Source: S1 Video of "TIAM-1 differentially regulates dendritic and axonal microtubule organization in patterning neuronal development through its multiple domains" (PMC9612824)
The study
The authors use the PVD sensory neuron of living C. elegans to ask how regulators of actin, in particular the RacGEF TIAM-1, affect axon and dendrite development and the organization of microtubules. A PVD neuron has an anterior primary dendrite, a posterior primary dendrite and an axon that innervates the ventral nerve cord.

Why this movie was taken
It is the wild-type recording, to be compared with a tiam-1(ok772) mutant in a separate movie. One panel shows a PVD cell body and the nearby neurites; printed labels mark the anterior dendrite, posterior dendrite and axon. Green is EBP-2::GFP, a marker of the plus tips of growing microtubules, seen as moving spots (comets). Worms in the study were immobilized with levamisole at mid-L4; figures have anterior left and ventral down. The methods give 1 frame per second for 2 minutes, matching the 120 frames. No clock or scale bar is visible in the frames supplied.

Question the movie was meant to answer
In which direction, relative to the cell body, do EBP-2 comets move in each labelled neurite, and how many enter the axon?

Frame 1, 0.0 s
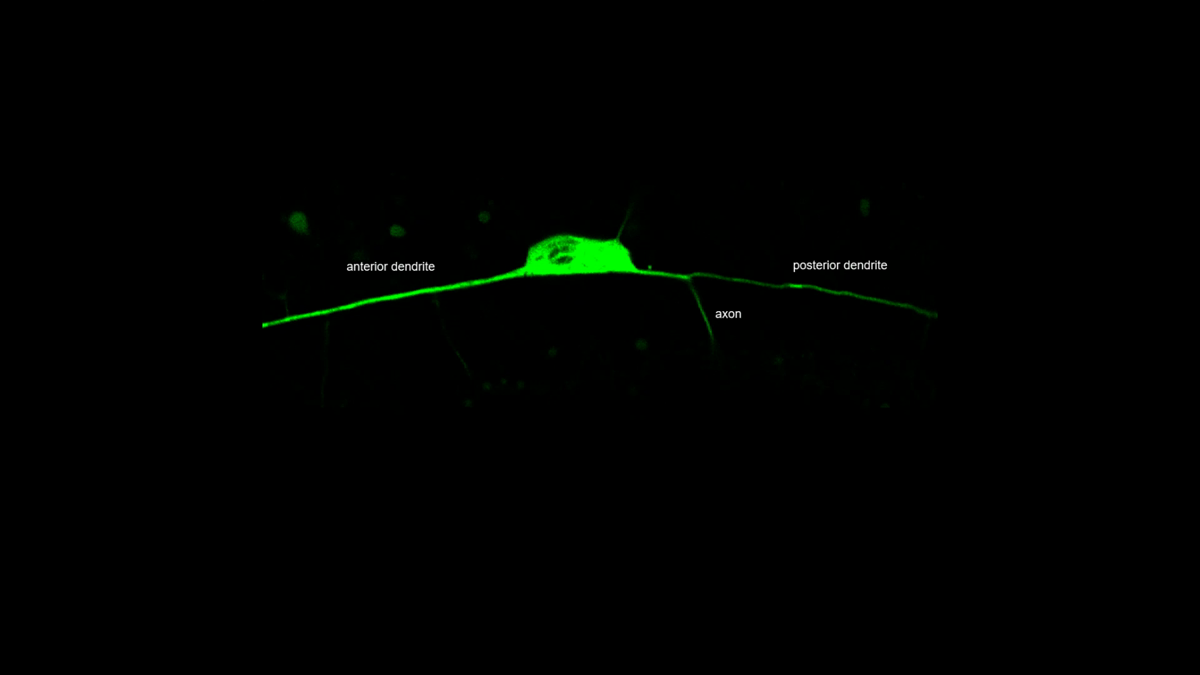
A PVD neuron lies along the worm's side and senses harsh touch and cold through its branched dendrites, while its axon carries output to the ventral nerve cord. Here the cell body sends one primary dendrite forward and a shared stalk backward, which splits into the posterior dendrite and the ventrally directed axon. Faint side processes leave the anterior dendrite, and another rises from the cell body.

Microtubules give these neurites their polarity, because motors read plus and minus ends to sort cargo. EBP-2 binds the growing plus tip and falls off behind it, so a comet's direction reports microtubule orientation. In other PVD recordings, comets in the anterior dendrite run mainly toward the cell body (minus-end-out), whereas those in the axon and posterior dendrite run mainly outward. This wild-type cell sets the baseline for asking whether losing TIAM-1, which activates Rac and so actin remodelling, alters that pattern.

At this moment the neuron is intact, with EBP-2::GFP filling the cytoplasm and largely sparing patches in the cell body that probably include the nucleus. A short bright stretch in the posterior dendrite could be a comet or a local accumulation; only movement will tell. Signal saturation in the cell body would hide comets there.

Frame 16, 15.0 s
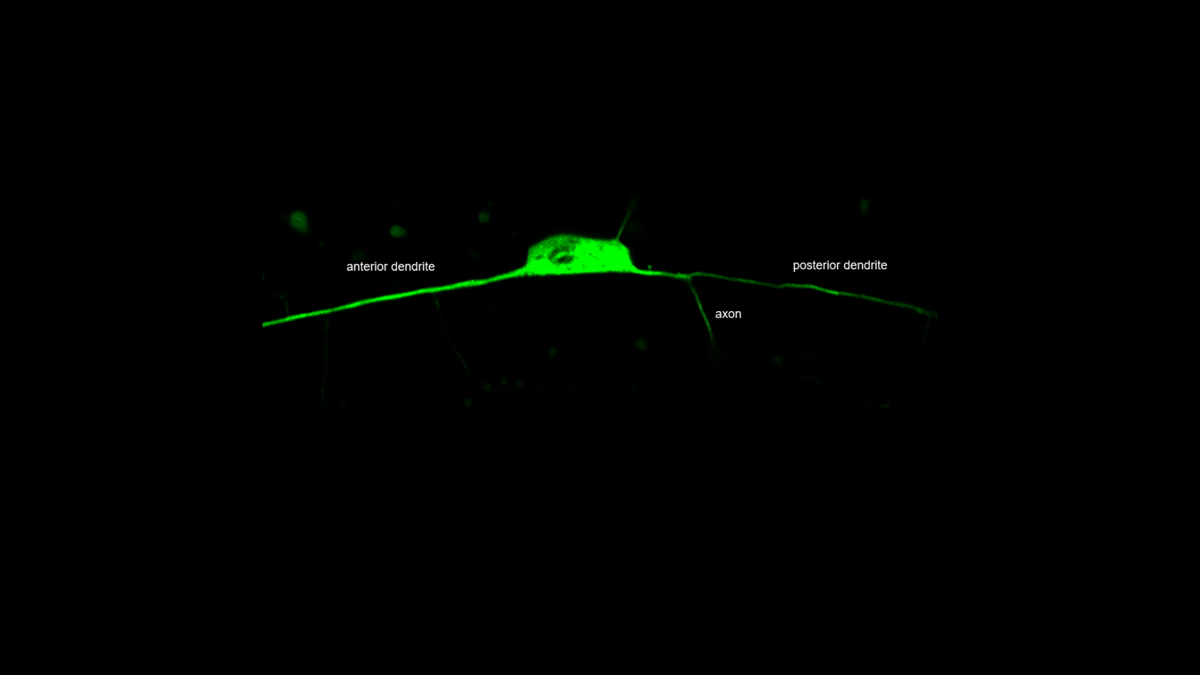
Microtubules are growing away from the cell body in the posterior dendrite, the axon and the thin process rising from the cell body, but toward it in the anterior dendrite. The bright stretch left open at the start is a comet: in the posterior dendrite it advances steadily outward and has clearly left its starting position by 15 s. A second tip enters the thin process at 1–2 s and runs outward along its visible length until about 13 s. In the axon, a weak spot moves outward from about 8 s. In the anterior dendrite, one tip moves inward near the far visible end throughout, and another heads for the cell body from about 8 s.

These directions fit earlier PVD work (PMC9714909). Steady advance suggests tubulin adding at the plus end, with EBP-2 binding fresh lattice; motor-driven sliding is less likely but not excluded.

In the cell body, EBP-2 signal runs along the dorsal edge (0–6 s), turns down the posterior edge (9–11 s) and enters the shared stalk by 12–15 s. One microtubule is probably bending along the cortex, though separate tips could give this sequence.

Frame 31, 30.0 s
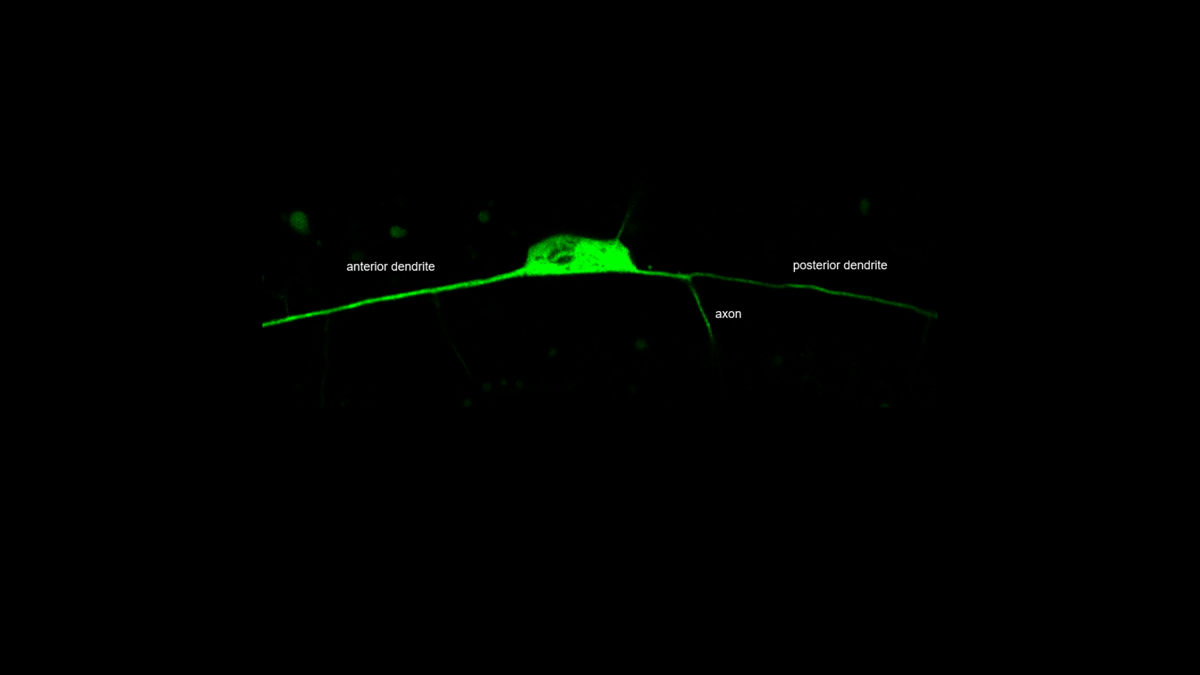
A microtubule keeps growing outward in the axon, and a second tip starts down it from the branch point. The first axonal EBP-2 spot continues away from the branch point, more slowly than the posterior comet, and fades near the outer visible stretch by about 29 s. At 25–26 s a new tip appears at the axon's base and runs outward to 30 s. The tip that entered the shared stalk advances until about 22 s and then lingers short of the branch point, where EBP-2 is also bright at 21–25 s. The new axonal tip is therefore probably the same microtubule turning into the axon, although a fresh start at the branch point would look similar. Both axonal tips are plus-end-out, as expected from earlier PVD work.

In the posterior dendrite, the outward comet advances to about 22 s, then fades by 25–28 s. EBP-2 needs freshly added tubulin, so growth probably paused or switched to shrinkage, though the tip may have left the focal plane. A dimmer proximal stretch stays put, probably not a comet. In the anterior dendrite, the inward tip reaches the cell body end at about 24 s, supporting minus-end-out microtubules there.

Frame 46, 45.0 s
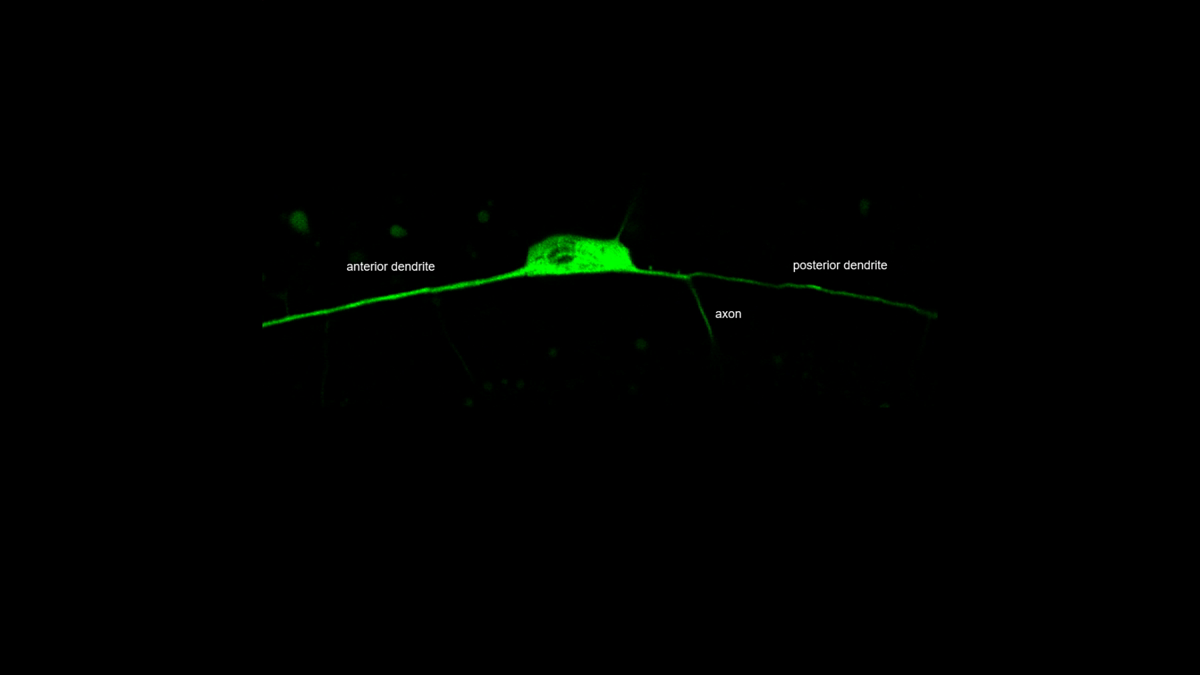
A microtubule resumes growth in the posterior dendrite. From about 43 s a compact EBP-2 spot forms in the outer part of the stationary stretch and by 45 s is already shifting outward. Beforehand, between about 26 and 42 s, the faint raised signal left behind by the first comet seems to retreat toward this place. EBP-2 at this expression probably labels older lattice weakly, so the retreat may show the first microtubule shrinking, and the new spot its rescue, the switch back to growth. The retreat is faint, so fresh nucleation or a separate microtubule remains possible.

In the anterior dendrite, two tips grow toward the cell body, one in the distal part (30–40 s) and one through the middle (31–46 s). Several tips now share this direction, so most growing microtubules there appear to be minus-end-out.

In the axon, the tip that started from the branch point stops advancing after 30 s. Its proximal stretch stays bright for several seconds and weakens by 45 s, consistent with growth having stopped. No new comet enters from the shared stalk.

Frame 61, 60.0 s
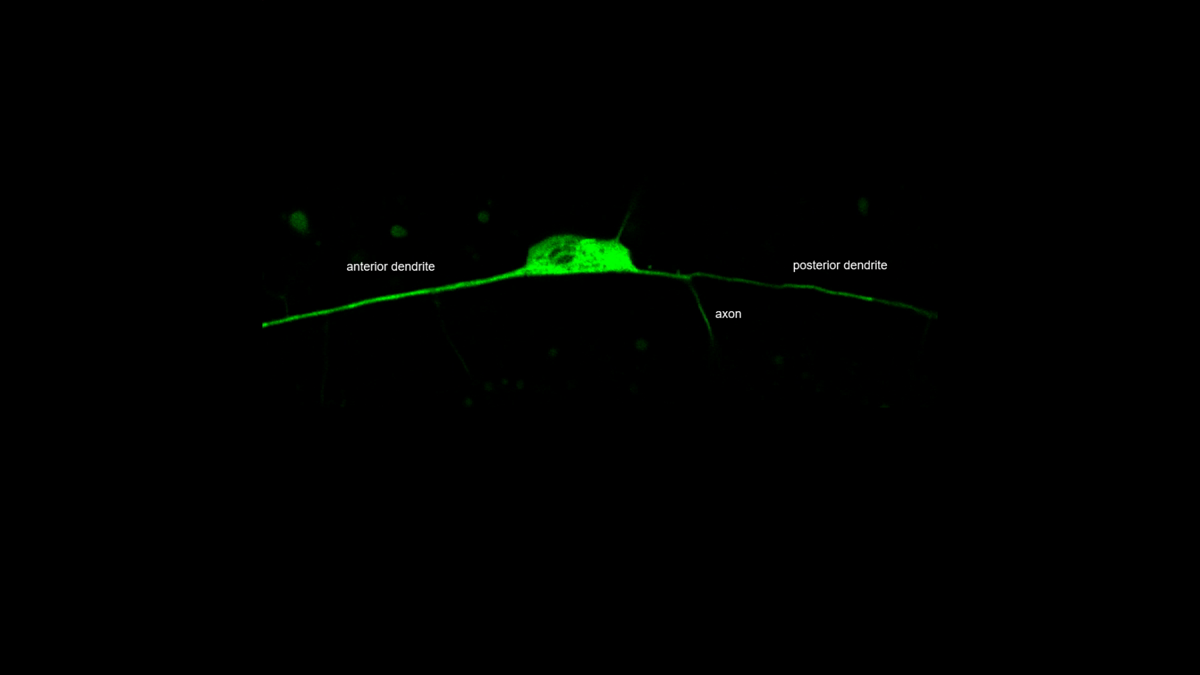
The microtubule that began growing in the posterior dendrite is extending away from the cell body. Its EBP-2 comet moves outward throughout, at a nearly even pace similar to the first comet's, and by 60 s is well beyond the stationary stretch, which stays behind. This second outward comet strengthens the case for plus-end-out microtubules here. Such steady growth suggests that tubulin addition was not interrupted by catastrophe, the switch to shrinkage. The restart within a stretch that lies behind the first comet's end fits rescue of the same microtubule, but this is a guess.

In the anterior dendrite, a fainter tip moves toward the cell body through the middle of the visible length from about 54 s, again minus-end-out. At 60 s, EBP-2 also brightens at its far visible end and at the dorsal edge of the cell body; without later positions, neither reports a direction.

The shared stalk brightens outward from the cell body at about 47–53 s, possibly a tip, but it is lost well short of the branch point. The axon's signal flickers without a followable comet, and none enters from the stalk.

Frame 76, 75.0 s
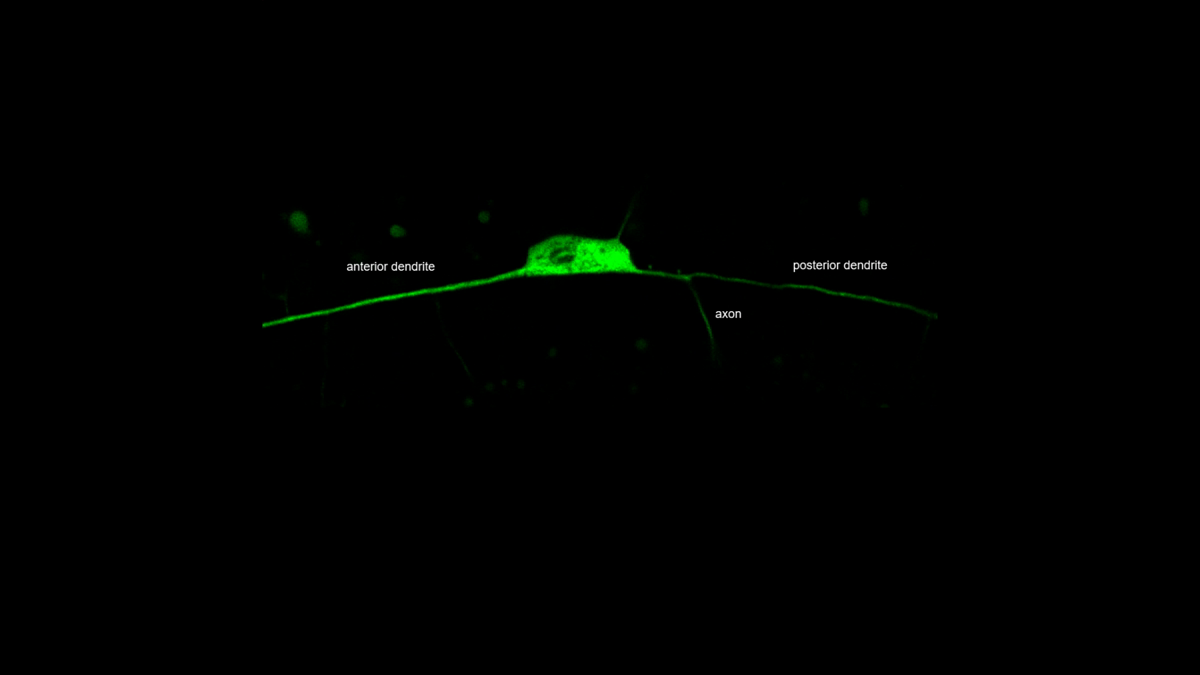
Microtubules in the anterior dendrite are growing toward the cell body, in more than one place at once. The brightening seen at the far visible end at 60 s moves inward until about 65 s, while a separate tip appears nearer the cell body at 64 s and moves inward until about 70 s, before blending into the bright shaft. A fainter tip in the middle also continues inward early in the interval. All are minus-end-out, opposite to the posterior dendrite.

In the cell body, the dorsal-edge signal is a growing tip: it runs posteriorly to the base of the thin process by 64 s, turns the corner at 65–66 s, and descends the posterior edge to the base of the shared stalk at 69–72 s. The near-continuous advance makes one microtubule bending along the cortex likely, repeating the route seen at the start; entry into the stalk is not clear.

The posterior comet continues outward until about 73 s, then stops and dims, suggesting that tubulin addition is failing. In the axon, a second clear outward comet starts at about 64 s in the outer visible stretch and keeps moving toward the ventral cord into the dimmer part beyond. It started within the axon, without entry from the stalk.

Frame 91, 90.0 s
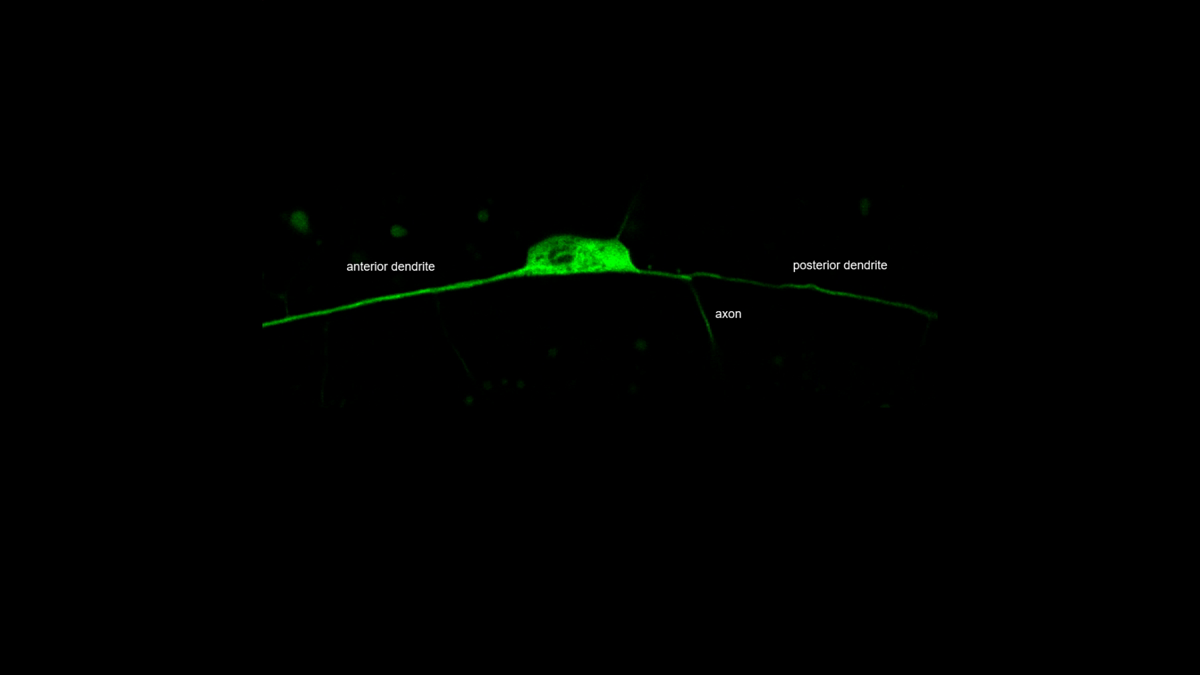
Microtubule growth continues from the shared stalk toward the posterior dendrite. A tip moves outward in the stalk at 75–79 s, EBP-2 brightens just beyond the axon branch point at 80–82 s, and from about 84 s a bright comet grows outward into the posterior dendrite, still advancing at 90 s. This is a third plus-end-out comet there, and it took the dendritic path rather than turning into the axon. It is probably the stalk tip, although the passage across the branch point is not resolved. A further tip moves along the stalk at 86–90 s toward the branch point, and another descends the cell body's posterior edge at 85–90 s, following the earlier cortical path.

Farther out in the posterior dendrite, the second comet does not resume. The raised signal behind it seems to retreat toward the cell body, as it did after the first, which suggests shrinkage.

In the axon, the second comet passes out of the clearly visible segment by about 78 s, and no tip enters from the stalk. In the anterior dendrite, one tip moves inward through the middle from about 82 s and another nearer the cell body from about 88 s, again minus-end-out.

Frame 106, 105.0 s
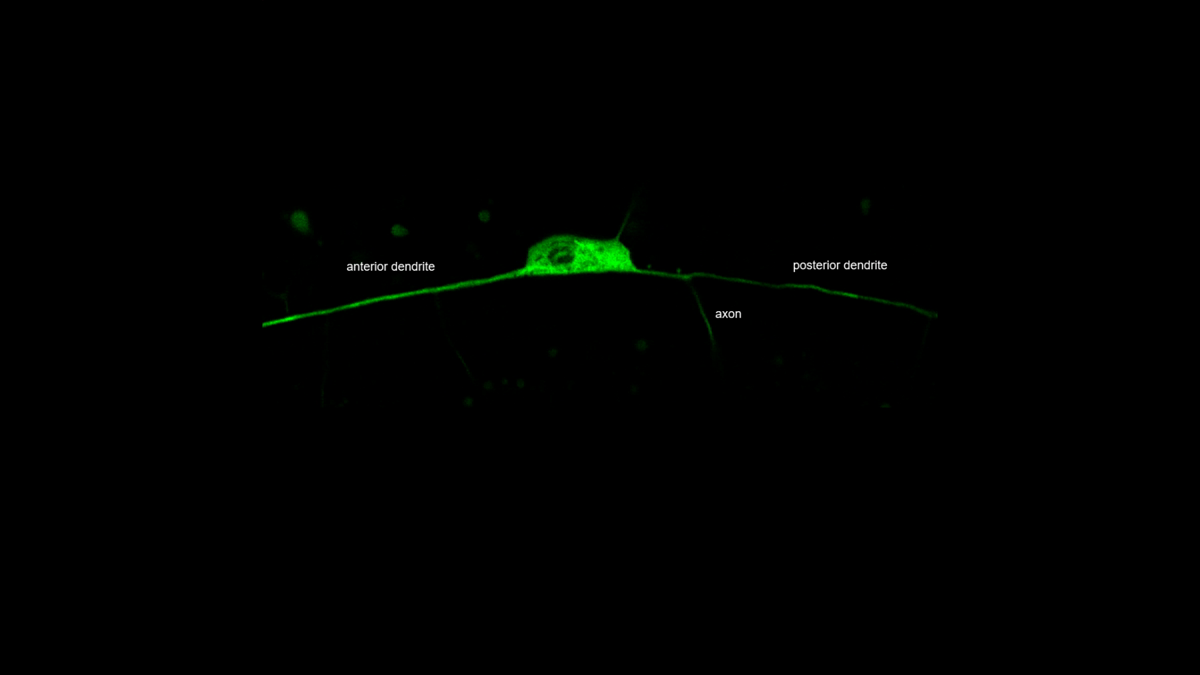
Microtubules are growing toward the cell body in the anterior dendrite in an unusually dense series, while growth restarts outward in the posterior dendrite. From the far end of the anterior dendrite, tips move inward at 92–98 s, at 94–103 s, and again from about 100 s, so the brightness there at 105 s is comets following one another rather than a fixed pool. Two tips nearer the cell body also continue inward, to about 97 and 100 s. All are minus-end-out.

In the posterior dendrite, the comet beyond the branch point keeps growing outward until about 93 s, then fades. A new tip starts at about 102 s and lies farther from the cell body at 105 s. It begins roughly a quarter of a cell-body length farther out than the 45 s start, so growth does not restart from one fixed spot. It begins close to where the retreating signal behind the second comet had reached by about 100 s, which fits rescue of a shrinking microtubule. Local nucleation remains possible.

In the cell body, a short EBP-2 streak appears at 105 s near the dorsal edge, beside the probable nucleus; this may be a growing tip, direction unknown. No comet visibly enters the axon.

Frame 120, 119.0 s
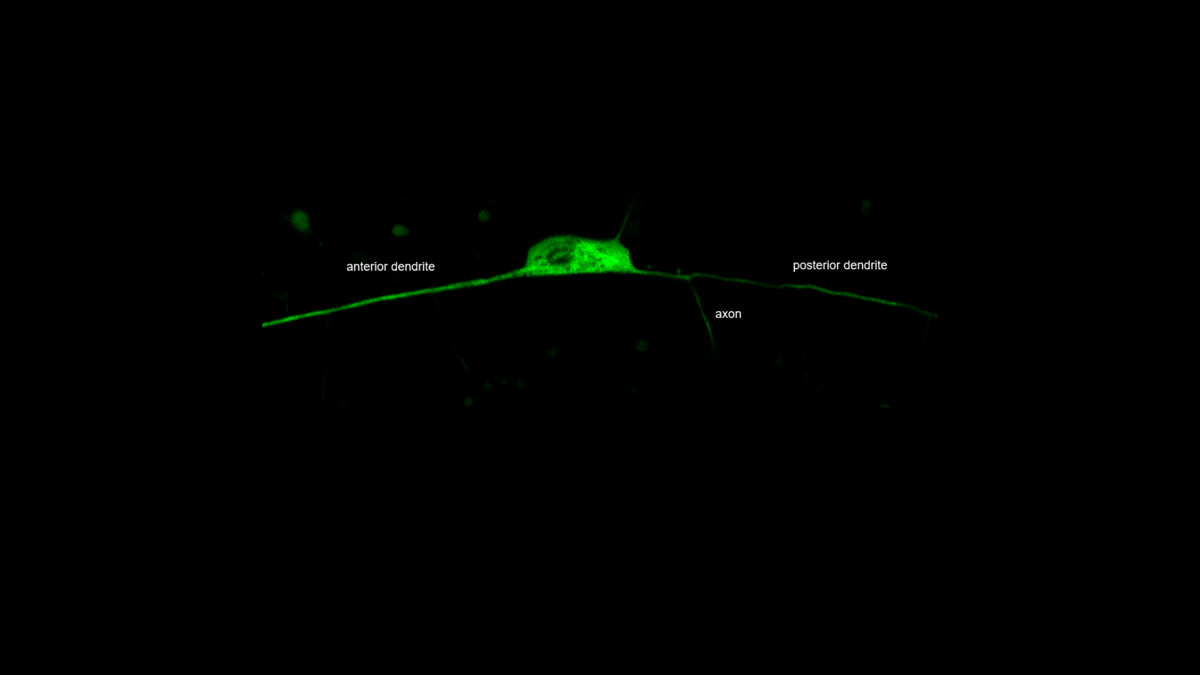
A microtubule tip now enters the axon. It moves outward along the shared stalk from 106 s, reaches the branch point at about 112 s, turns into the axon and is still growing toward the ventral cord at 119 s. This is the clearest entry of the recording, and it shows that growth from the stalk can supply the axon with plus-end-out microtubules; nothing comparable follows into the posterior dendrite.

The two primary dendrites keep opposite directions. In the posterior dendrite, the tip that started at about 102 s advances outward to 119 s while the persistent stretch stays behind, the fourth plus-end-out comet followed there. In the anterior dendrite, the latest distal tip moves steadily toward the cell body until about 117 s, then fades into the bright shaft, again minus-end-out.

In the cell body, the dorsal streak extends posteriorly by 107 s, and a faint diagonal signal near the stalk at 112 s may be its continuation. A second streak moves posteriorly past the probable nucleus at about 108–116 s. Both could be microtubules growing toward the posterior side, where the stalk and axon begin, but neither can be followed into the stalk.

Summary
A PVD neuron sorts cargo along microtubules, so their polarity helps set apart its axon and dendrites. EBP-2::GFP binds growing plus tips, and its movement reveals that polarity. In this wild-type cell, four followed tips in the posterior dendrite grew away from the cell body (0–22, 43–73, 84–93 and 102–119 s). In the anterior dendrite, at least ten tips grew toward the cell body, from the first second to the end, most densely at about 82–117 s. Four axonal tips grew outward (8–29, 25–30, 64–78 and 112–119 s). One grew outward into the thin process rising from the cell body (1–13 s). Tips also ran along the cell-body cortex toward the shared stalk (0–12, 59–72 and 85–90 s). The neurites kept their shape throughout, so what changed was microtubule growth. The cell body's overall dimming is probably bleaching, which made internal signal easier to see but weak comets harder to detect.

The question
The movie answers the direction for each neurite. All four followed posterior comets move outward, so those microtubules are plus-end-out. All clear anterior comets move inward, indicating minus-end-out microtubules; bright background may hide others. All four axonal comets move outward, so growing microtubules there are plus-end-out. One comet clearly enters the axon from the shared stalk (about 112 s). A second probably does at 25–26 s, when a tip starts down the axon from the branch point just after one had travelled the stalk, but its passage through the branch is not continuous. The other two are first seen already inside the axon. These are minimum counts, because axonal signal is weak. In the companion tiam-1 recording, the posterior comets that can be followed run mostly toward the cell body, but one cell of each genotype cannot establish what TIAM-1 does.

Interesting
1. Posterior growth restarts at about 43 and 102 s at different distances from the cell body, each time near where faint raised signal had seemed to retreat after the previous comet stopped. One microtubule may be shrinking and being rescued repeatedly. The restarts are certain, the retreat is faint, and the cause is a guess. Longer recordings with labelled tubulin, γ-tubulin and the minus-end protein PTRN-1 could separate rescue from new nucleation.

2. Tips follow the cell-body cortex around the posterior corner toward the shared stalk (0–12, 59–72 and 85–90 s), and the first sequence continues into the stalk. Cortical guidance might steer microtubules into particular neurites. The repeated route is fairly certain; that each is a single microtubule is likely but not proven. Fast volumetric imaging, with and without disruption of cortical actin, would test it.

3. A tip grows outward into the thin process rising from the cell body (1–13 s), unlike the inward tips in the anterior dendrite. Polarity might therefore be set separately in each process. Confidence is high for direction and low for the generalization, because this is one comet. Counting comets in such processes across many cells, with a membrane marker to identify them, would test it.

